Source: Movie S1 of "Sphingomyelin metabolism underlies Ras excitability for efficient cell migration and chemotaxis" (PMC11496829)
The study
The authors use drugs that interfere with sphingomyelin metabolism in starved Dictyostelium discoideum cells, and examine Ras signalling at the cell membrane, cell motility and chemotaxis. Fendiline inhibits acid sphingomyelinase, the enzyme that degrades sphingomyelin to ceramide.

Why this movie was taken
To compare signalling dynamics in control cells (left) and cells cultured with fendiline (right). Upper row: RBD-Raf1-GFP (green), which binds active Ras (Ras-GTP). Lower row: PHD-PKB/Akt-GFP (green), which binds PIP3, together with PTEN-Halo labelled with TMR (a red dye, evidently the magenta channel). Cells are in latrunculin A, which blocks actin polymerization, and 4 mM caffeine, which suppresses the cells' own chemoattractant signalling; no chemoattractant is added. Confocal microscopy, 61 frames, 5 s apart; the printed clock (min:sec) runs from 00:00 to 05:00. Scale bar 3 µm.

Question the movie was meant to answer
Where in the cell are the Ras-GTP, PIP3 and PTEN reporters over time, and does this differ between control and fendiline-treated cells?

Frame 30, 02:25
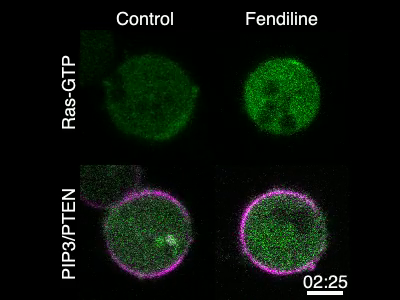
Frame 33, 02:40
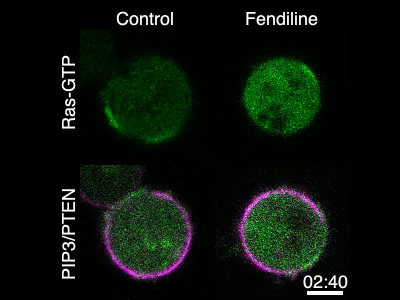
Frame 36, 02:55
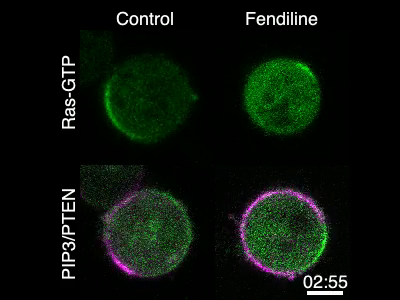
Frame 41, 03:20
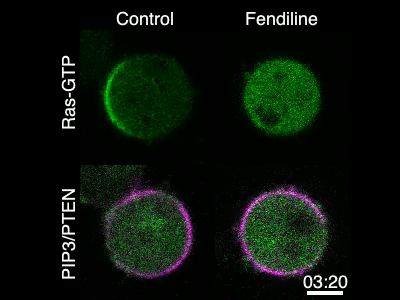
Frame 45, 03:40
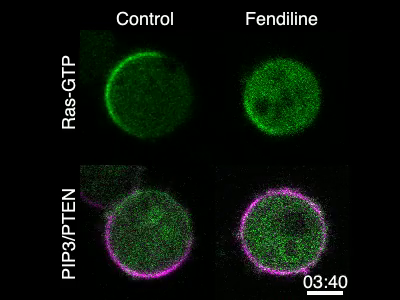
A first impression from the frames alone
The one fendiline PIP3 event runs every phase slowly, so the drug may stretch the excitable cycle as well as suppress firing. Seen: PTEN thins from about 02:15 and drops clearly at 02:25. PHD builds only from 02:40, is strongest around 03:00-03:05 and is gone by 03:20, and PTEN is still thin at 03:40. PTEN loss thus leads peak PHD by roughly 35-50 s, against about 5 s in the control, and the episode lasts over a minute at one place. The order (PTEN out, PIP3 up, PIP3 down, PTEN back) is kept. Inference: slow PI3K recruitment or slow PTEN and phosphoinositide exchange in a membrane with altered sphingomyelin could do this. Blocked ignition alone would not.

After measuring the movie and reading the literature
PTEN left early, but PIP3 was not slow
In one PIP3 flare in one drug-treated cell, PTEN left part of the membrane up to about 40 seconds before PIP3 peaked there, because PTEN loss spread one way and PIP3 came back the other way; this single event does not show that the drug slows the whole cycle.

Not testable here, and needed for any causal claim: more fendiline events, z-stacks, and a Ras probe in the same cell. What follows rests on one event in one fendiline cell, compared with one control cell.

In resting Dictyostelium membrane PTEN is bound and PIP3 is low; when Ras fires, PI3K makes PIP3 and PTEN leaves. The first reader saw one flare in which PTEN seemed to leave long before PIP3 came, and suggested that fendiline stretches every phase.

The flare is real. On the right flank PTEN falls to about a third of baseline and PHD more than doubles. PTEN's early departure is also real, but only in part of the patch: it precedes the PHD peak by about 43 s at 0-10 degrees and by 10-14 s at 40-50 degrees; the control median is 11 s. Waits of at least 25 s with PTEN low before PHD rises are found at 2-7 of 12-15 points of this event, depending on threshold, and at none of 158-286 control points.

The gradient follows from geometry. PTEN loss spreads from about -20 to +62 degrees, whereas PIP3 starts near 50 degrees and moves back to about 13. The lag is long where PTEN left first and PIP3 arrived last.

A uniformly slowed cycle is not supported. PHD lasts 20 s where it is brightest, like the control's 18.6 s, although it lasts 26-34 s further down. The time PTEN stays low after PIP3 overlaps the control, and late PTEN return is known.

Several measurements also weaken my own reading. PTEN-low membrane without raised PHD is as common in the control, where it mostly follows PIP3 rather than preceding it. An automatic slope test also gave opposite front directions in 3 of 9 control domains, though the fit is unreliable there. And protrusions on the flank slid by about 40 degrees as PTEN fell, so a PTEN-free zone tied to PIP3 outside the section may have moved into view.

Earlier work describes two states, with PTEN exclusion always accompanied by PIP3 in migrating cells. A lasting state lacking both would be an exception, but one section cannot establish it. The paper's fendiline kymograph shows, by eye, flashes with thin dark rims and a late PTEN-dark strip; the Results and Discussion passages read do not discuss them.

Decisive test: fast z-stacks of PTEN, PHD and a Ras probe in many control and fendiline cells, with sphingomyelinase rescue.

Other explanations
1. Out-of-plane or moving membrane (about 40%; could itself produce the pattern above): a PTEN-free zone tied to PIP3 above or below the section enters the ring, or membrane slides through it. For: one section; flank protrusions slid as PTEN fell; green also dips near -15 deg beside a dark vacuole. Against: radius and far side steady; gradient survives correction. Not excluded.
2. Whole cycle slowed by the drug (the reader's claim; about 5%). For: longer PTEN-low time (about 70 vs 36 s), longer lag at one end, PHD FWHM 26-34 s at 30-70 deg. Against: 20 s FWHM where PHD is brightest; control-like lag at 40-50 deg; PTEN tail after PHD similar to control; RBD FWHM at a point not longer (median 30 s, 28 points, vs 40 s, 142 points; one cell each). The paper's shorter Ras domain lifetime (62.5 vs 284.0 s) concerns domains, not local kinetics.
3. Selective slow PTEN return or slow PI3K recruitment (about 4%). Against: PTEN tail overlaps control; late PTEN return is normal (PMC6432713); lag is near control at one end.
4. Noise, splice or scaling (about 1%): excluded by amplitude and constant frame differences.

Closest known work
Nearest: PMC6203803 (opened, passages; Matsuoka & Ueda 2018): PTEN exclusion in migrating cells was 'always accompanied' by PIP3, with jumps between two states without loitering; it also cites PTEN loss without PIP3 in pi3k-null cells after cAMP. Left as new: one unstimulated fendiline-cell event in which PTEN loss preceded PIP3 by tens of seconds in the section.
PMC6432713 (opened, passages; Fukushima 2019): latrunculin-treated cells; PIP3 follows Ras by 0.9 s and PI3K by 2.3 s; PTEN rises after PIP3 falls. Same order and late PTEN return; no long lead of PTEN loss in what I read, no fendiline.
PMC3199247 (opened, passages): PTEN-occupied and PTEN-depleted states during actin recovery; no matching lag in passages read.
PMC11079865 (opened, passages): 3D wave model; supports taking the out-of-plane rival seriously.
PMC8479871, PMC10933043: search abstracts only. PMC11496829: the source.

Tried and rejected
Whole-membrane cross-correlation: uninformative in fendiline (minimum -0.12) though it finds the coupled control waves (-0.47). Interior-texture rotation: too weakly correlated. Rigid-rotation correction: approximate, as the shift is not uniform. Per-domain front slopes: unreliable in control, several fitted lags of 45-95 s contradict the direct wait test (maximum 15 s), so no claim rests on it; its result is reported because it does not support fendiline specificity. PTEN-low/PHD-quiet fraction: no difference between cells. No lag was measured from Fig. 2G, whose pixels were not available to scripts.

